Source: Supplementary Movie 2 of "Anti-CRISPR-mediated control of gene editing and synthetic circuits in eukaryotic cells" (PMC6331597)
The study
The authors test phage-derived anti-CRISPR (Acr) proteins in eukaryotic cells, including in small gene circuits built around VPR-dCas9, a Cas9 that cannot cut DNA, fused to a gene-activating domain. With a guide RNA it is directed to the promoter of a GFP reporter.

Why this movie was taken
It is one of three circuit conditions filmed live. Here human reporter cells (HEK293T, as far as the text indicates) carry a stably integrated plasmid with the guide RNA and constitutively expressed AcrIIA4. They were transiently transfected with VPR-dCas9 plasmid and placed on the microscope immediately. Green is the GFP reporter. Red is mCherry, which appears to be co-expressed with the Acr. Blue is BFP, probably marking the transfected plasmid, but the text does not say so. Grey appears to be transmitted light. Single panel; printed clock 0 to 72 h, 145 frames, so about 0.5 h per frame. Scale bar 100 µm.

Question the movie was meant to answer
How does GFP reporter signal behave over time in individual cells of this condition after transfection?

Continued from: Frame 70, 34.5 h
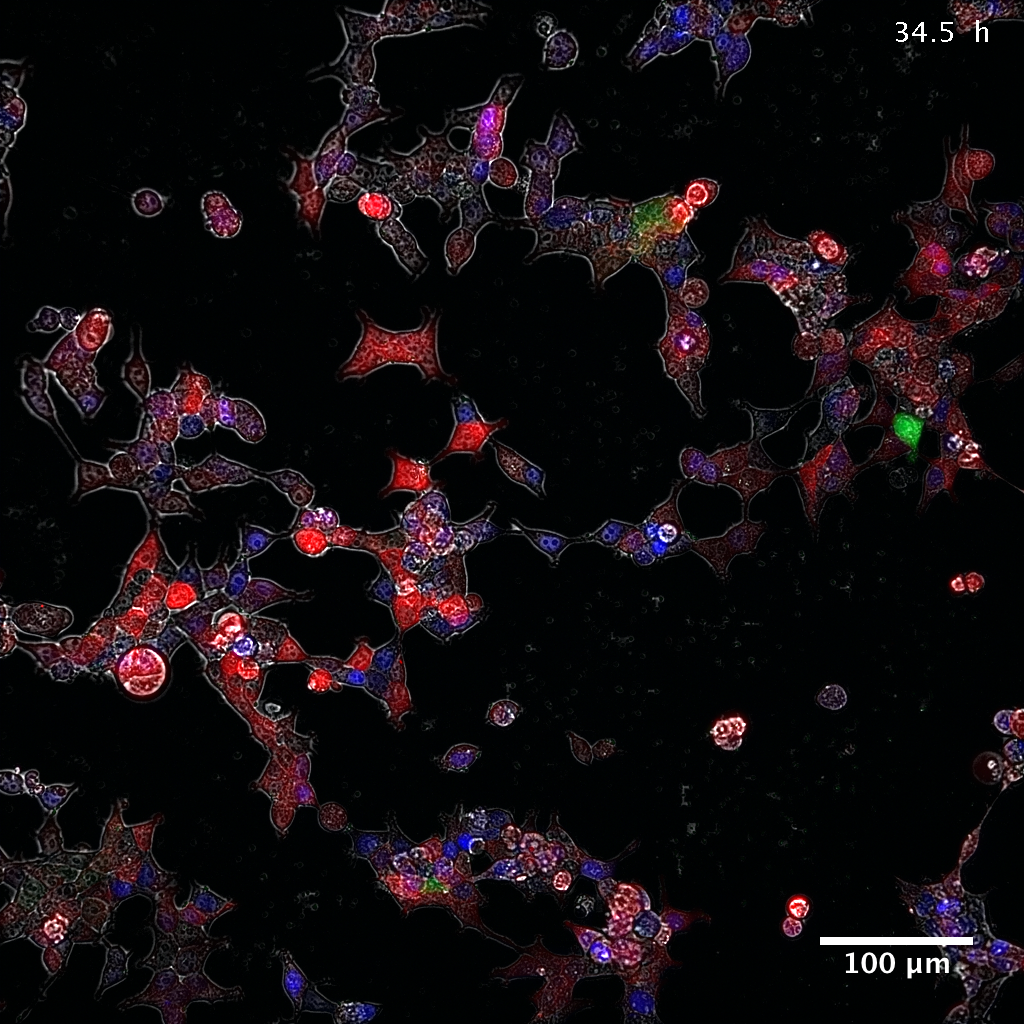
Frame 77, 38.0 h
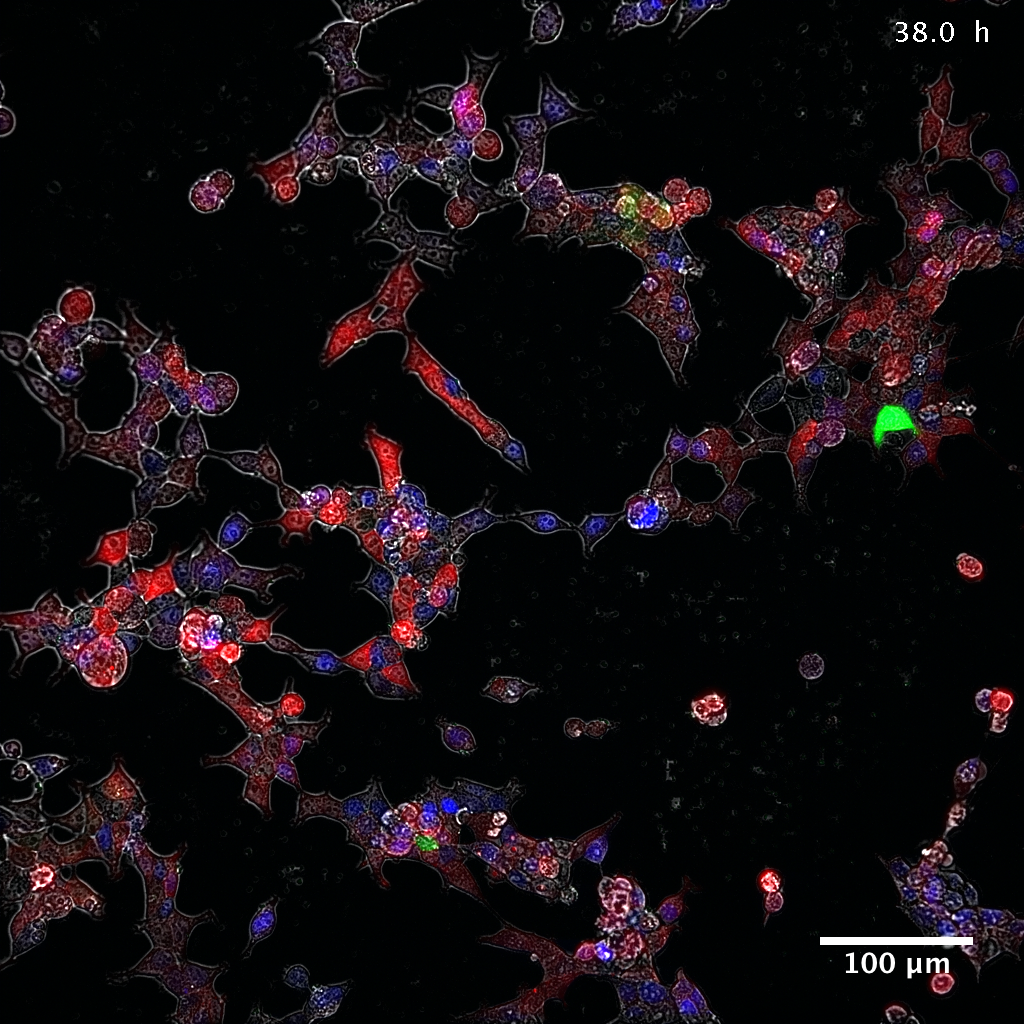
Once activation escapes AcrIIA4, it appears to run strongly, but escape remains confined to very few cells. The right-hand cell's GFP roughly doubles through the interval while the cell broadens against its cluster; transcription is probably continuing, and stable GFP accumulates on top of earlier product. From about 36.5 h the display is at its ceiling in this cell, so later brightness cannot show a further rise or a stop. The lower central cell stays GFP-positive but modest and compact. In the older weak group, cells round up by 38 h and crowd against mCherry-rich neighbours. The brightest BFP- and mCherry-positive cell above remains GFP-dark, still consistent with inhibitor excess.

High AcrIIA4 does not visibly prevent division, if mCherry reports it: a bright cell below the upper-central group is spherical at 36 h, paired at 37 h and elongated by 38 h, as in mitosis and re-spreading. Its neighbour rounds at the same time and is already a pair at 36.5 h, probably a second mitosis, before stretching from the island. The packed mCherry-rich mass opens a cleft by 35 h as cells separate. The swollen cell's line disappears by 35.5 h without division, weakening the delayed-mitosis idea.

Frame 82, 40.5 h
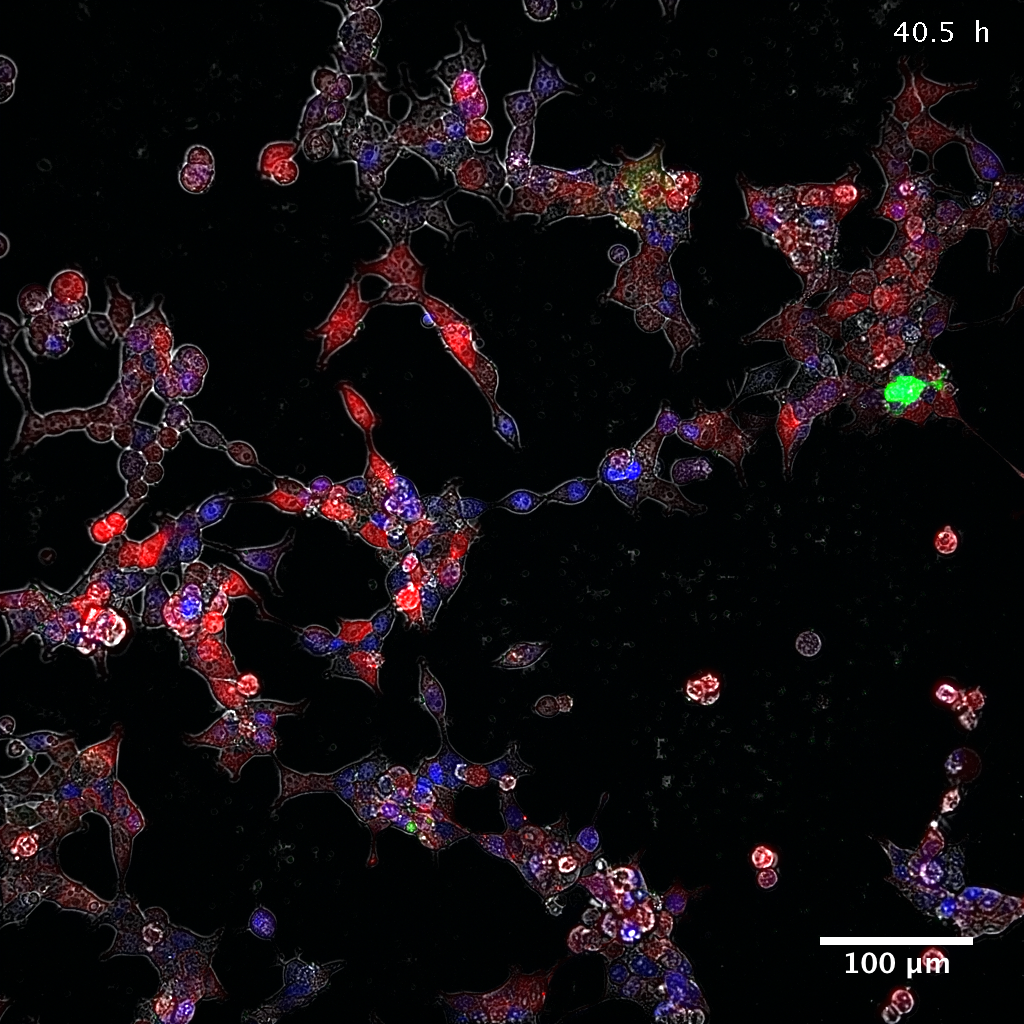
AcrIIA4 still confines strong activation to one obvious cell, and that cell may now be in trouble. The right-hand escapee stays intensely GFP-positive, but it changes from a smooth dome to a compact body by 38.5 h, then stretches, and by 40.5 h is lumpy with GFP-positive fragments beside it. That suggests blebbing or death, though retraction leaving processes is possible; it does not mean its promoter was shut off. The lower central GFP cell shrinks to a small, fainter spot, so its weak escape is not building. In the older group, rounded cells flatten and their GFP becomes diffuse, supporting the idea that rounding had only concentrated existing protein. BFP-rich cells remain GFP-dark.

The swollen cell finally breaks up into bright, refractile lobes between 39 and 39.5 h, as in apoptotic blebbing. Nearby, a strongly mCherry-positive cell is round at 40 h and two-lobed at 40.5 h, probably dividing. The cell bridge to the small neighbouring island gives way around 39.5 h and its cells retract.

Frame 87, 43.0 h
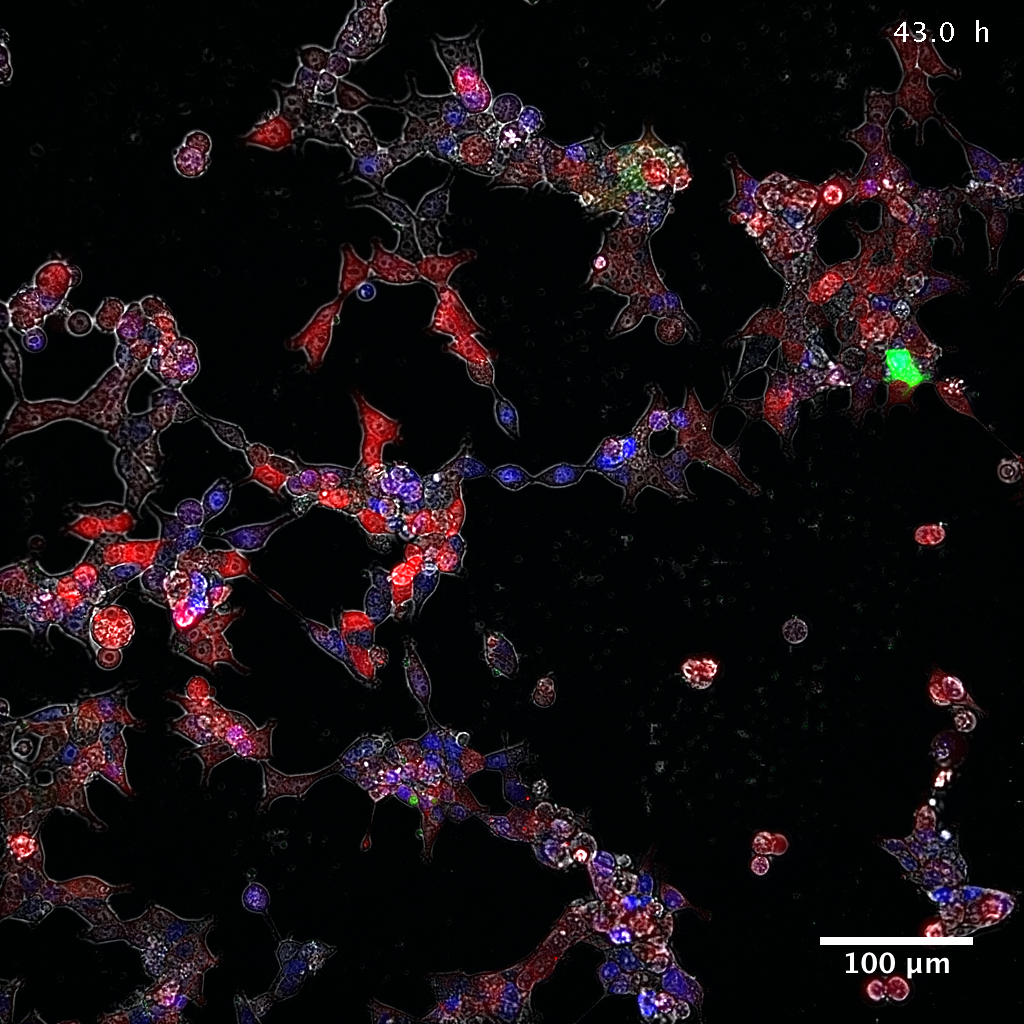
AcrIIA4 still restricts strong activation to the one right-hand cell, and my suspicion that this cell was dying now looks too pessimistic. It goes from lumpy to an angular, spread body by 42 to 43 h and stays intensely GFP-positive, while the small GFP-positive pieces beside it fade from view; they were probably shed membrane or a retracted process. Because GFP is stable, its brightness cannot show whether VPR-dCas9 is still driving transcription. The lower central GFP spot stays small, the older weak group only redistributes, and BFP-rich cells remain GFP-dark, so escape is not spreading.

The two-lobed, mCherry-rich cell did divide: it flattens from 41 h into a spread pair. Meanwhile the dying swollen cell's refractile lobes give way to a granular sphere by 42.5 h, suggesting late swelling after apoptosis, though retained mCherry argues against complete rupture. Below the left-central cluster, a chain of cells pulls apart around 41.5 h and both ends retract.

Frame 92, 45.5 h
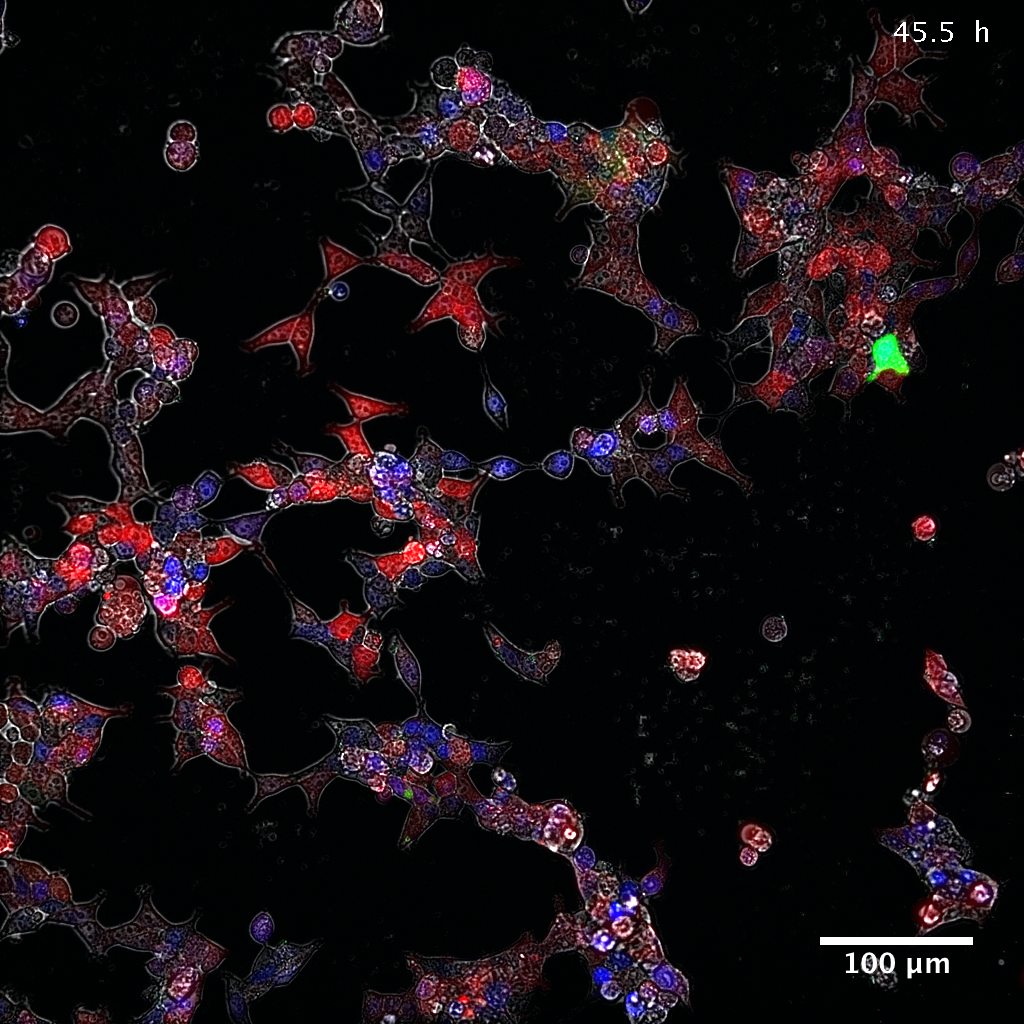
AcrIIA4 still holds the culture near-silent almost two days in, with strong activation confined to the right-hand escapee. That cell keeps intense GFP and an angular, attached body, which supports recovery from its earlier lumpy phase. Its overlapping BFP suggests the delivered plasmid is still expressed there, though stable GFP alone would also explain its brightness. The lower central spot stays small. The older weak group loses most of its distinct GFP between 43 and 45.5 h as mCherry-rich cells crowd over it, which argues further against slow-building escape. BFP-rich cells remain GFP-dark, so activator expression alone does not predict escape.

A strongly mCherry-positive cell beside the upper-central group rounds by 44.5 h and is a separated, rounded pair at 45.5 h, probably mitosis; high inhibitor, if mCherry reports it, still permits division. The swollen dying cell dims markedly in mCherry from about 44 h and becomes irregular and granular, suggesting its membrane has now become leaky, as in secondary necrosis. The thin cell bridge between the upper-left cluster and central island breaks by 44 h; its linking cell recoils, rounds up and rejoins the upper-left cluster.

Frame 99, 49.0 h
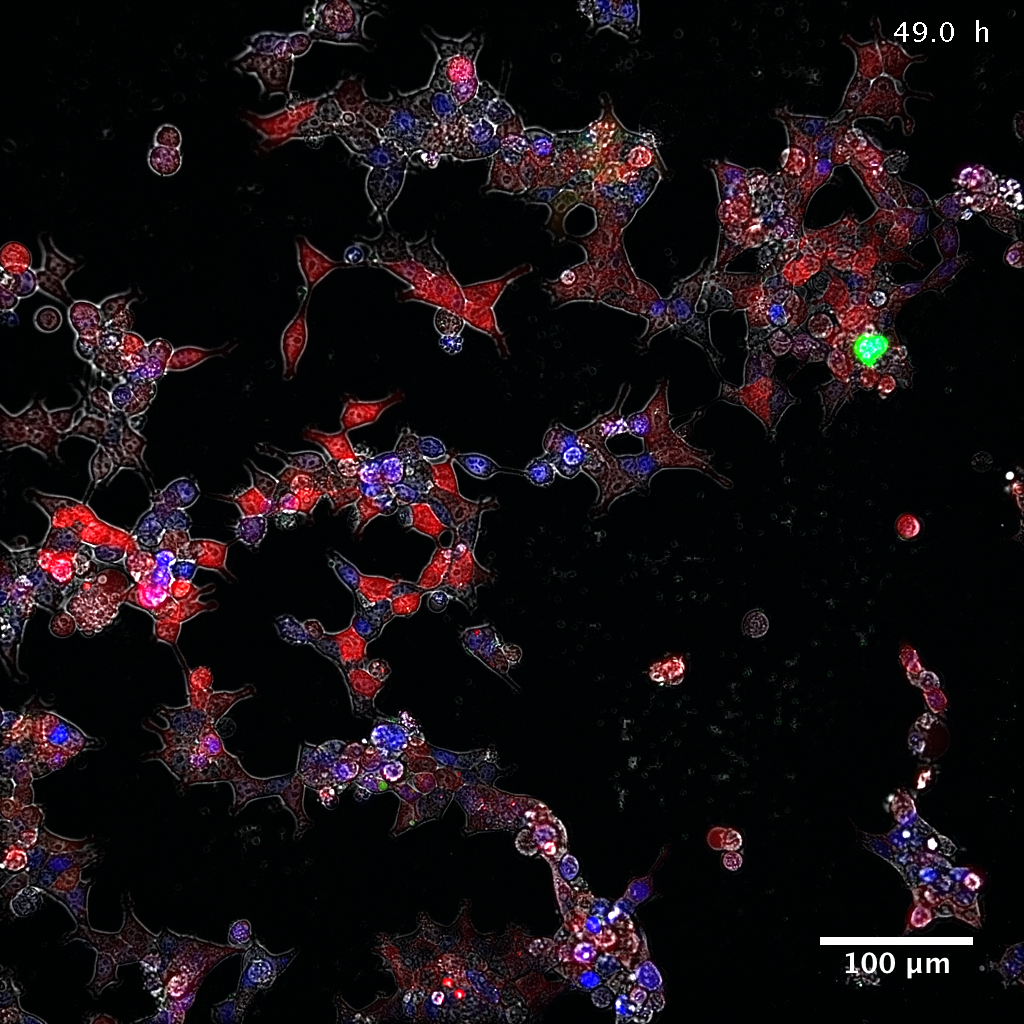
AcrIIA4 still confines strong activation to the right-hand escapee, which keeps intense GFP but withdraws its angular edges and is round by 48 h. It has not visibly split and looks lumpy by 49 h, so mitosis, retraction and renewed stress all remain possible; my idea that it had recovered was premature. The lower central spot stays small, the older weak group shows hardly any distinct GFP, and BFP-rich cells remain GFP-dark, consistent with inhibitor still exceeding activator.

Two BFP-positive spindle cells lose their hold. One shortens onto the lower central island by 46.5 h; the other recoils along its tether at 48.5 h and becomes lumpy. Cells at the right edge also bleb, probably dying, so escape is not needed for this stress.

The mCherry-rich pair beside the upper-central group spreads, supporting mitosis. Below that group, a broad mCherry-positive body resolves into two spindle cells, one reaching the upper-left cluster, perhaps neighbours separating. The BFP- and mCherry-positive linking cell leaves the left-central cluster for the central island around 48 h.

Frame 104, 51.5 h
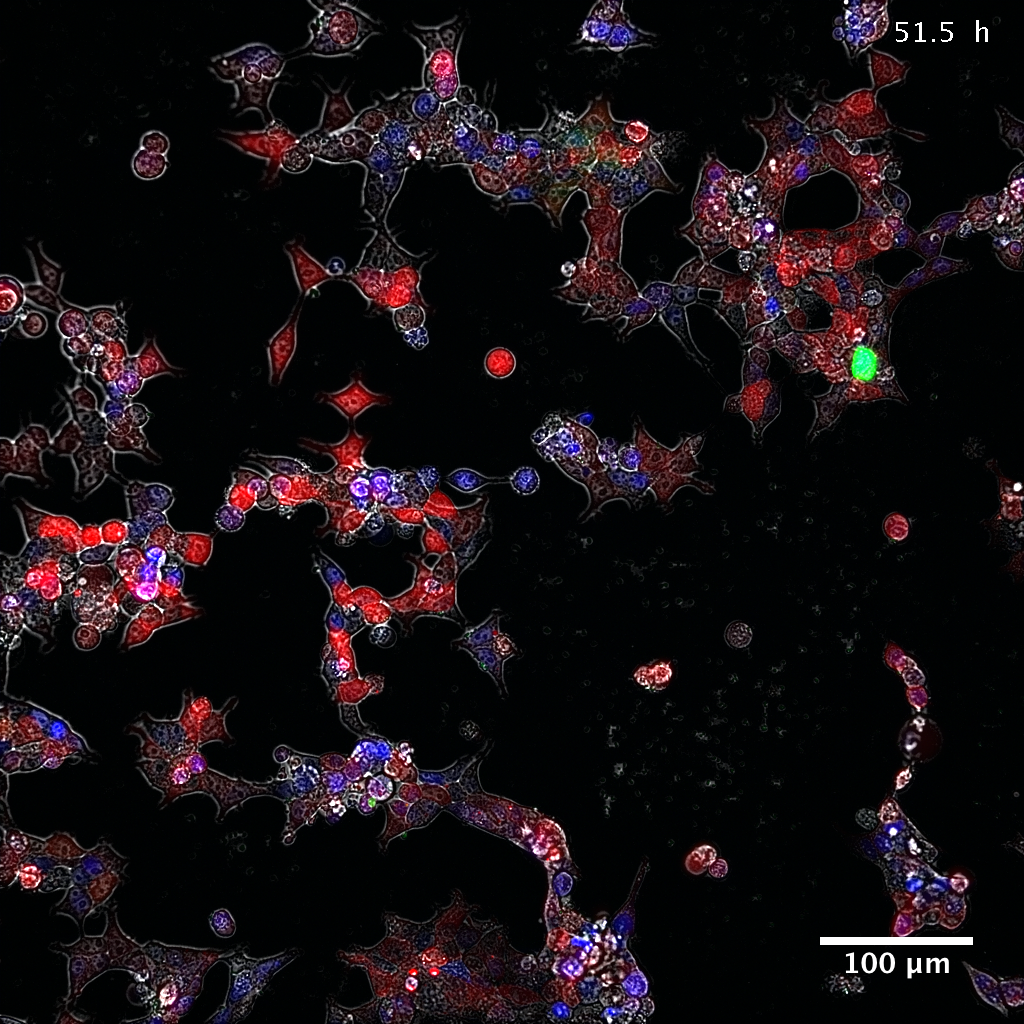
AcrIIA4 continues to keep most activator-expressing cells off, with strong output still limited to the right-hand escapee. That cell changes from lumpy to a smoother, compact oval while keeping intense GFP. It has not split in more than three hours since rounding, so ordinary mitosis now looks unlikely; retraction or partial recovery from stress fits better. Its display has been at the ceiling since about 36.5 h, so steady brightness says nothing about continuing promoter activity. In the older weak group, an attached BFP-positive cell now carries faint GFP, strengthening slowly since about 46 h, a candidate for slight escape. The lower central spot stays tiny and other BFP-rich cells remain GFP-dark.

The clearest activity is in adhesion. Below the upper-central group, a strongly mCherry-positive cell draws in by 50 h, pulls away on a tether by 50.5 h and is a free sphere by 51 h, through either detachment or loosely attached mitotic rounding. The BFP-positive bridge to the small neighbouring island breaks around 50.5 h, and the island contracts, closing its internal gap. In the left-central cluster, an mCherry-rich cell rounds by 50 h and two smaller round cells lie side by side by 51 h, probably daughters.

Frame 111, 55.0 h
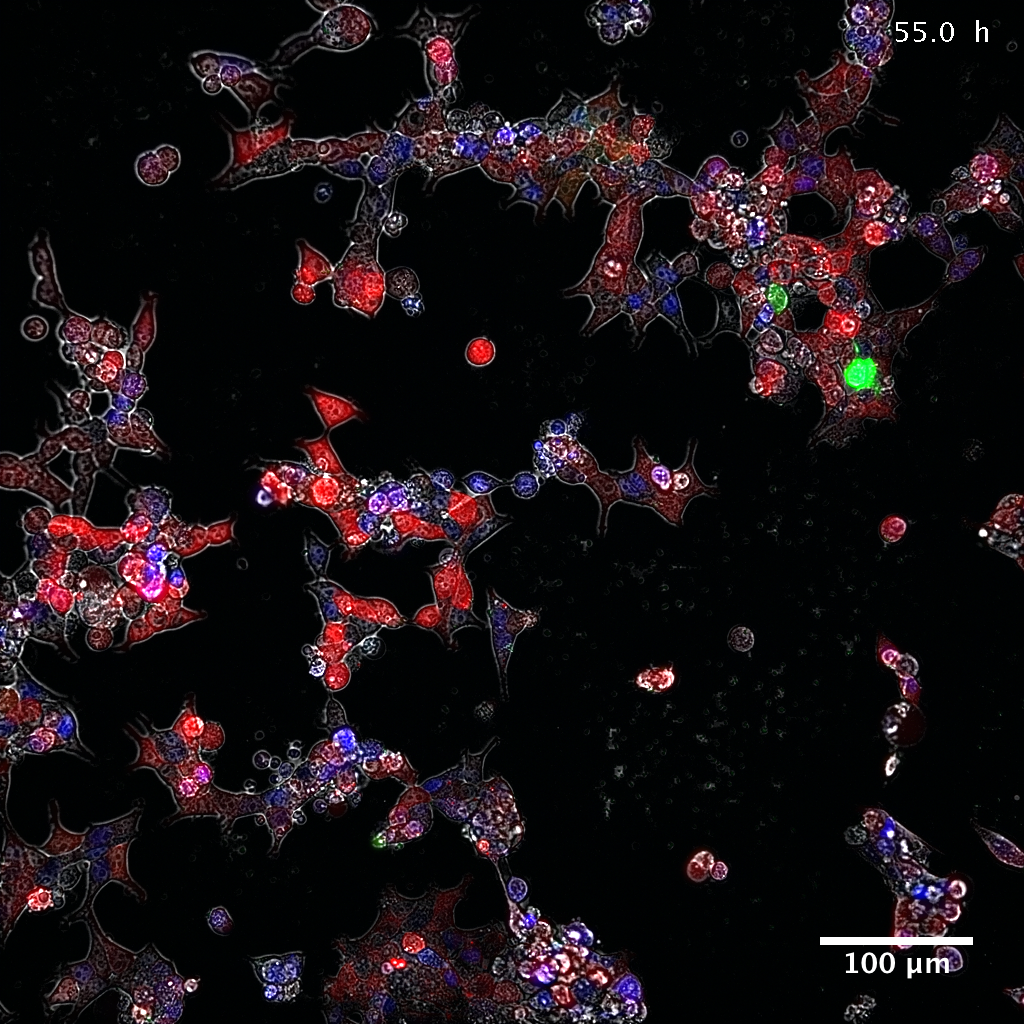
AcrIIA4 block now fails in a second cell of the right-hand cluster. GFP is first visible there at 52 to 52.5 h and climbs in every frame to a clear signal by 55 h. The cell has little visible mCherry and no conspicuous BFP, and it lies beside a BFP-rich neighbour that stays GFP-dark. Weak or lost AcrIIA4 therefore fits at least as well as a surplus of activator, although some VPR-dCas9 must be present. This late start fits a slow, cell-specific failure rather than a shared delay. The original escapee stays intensely GFP-positive and changes from oval to a broader body with a process, so it still has attachment and shape control. The faint BFP-positive cell in the older group does not ramp; the lower central spot grows slightly at 54 h; most BFP-rich cells stay GFP-dark.

At the edge of the left-central cluster, an mCherry-rich cell is spherical at 52 h, two small bodies by 53 h and spreading by 54 h, probably mitosis. The free mCherry-rich sphere pinches into a figure-of-eight at 53.5 h and relaxes to round by 54.5 h, as if a cleavage furrow formed and regressed, so failed mitosis is now plausible. The bridge to the small neighbouring island reforms, while the mCherry-rich column loses its tether to the lower central island around 54.5 h.

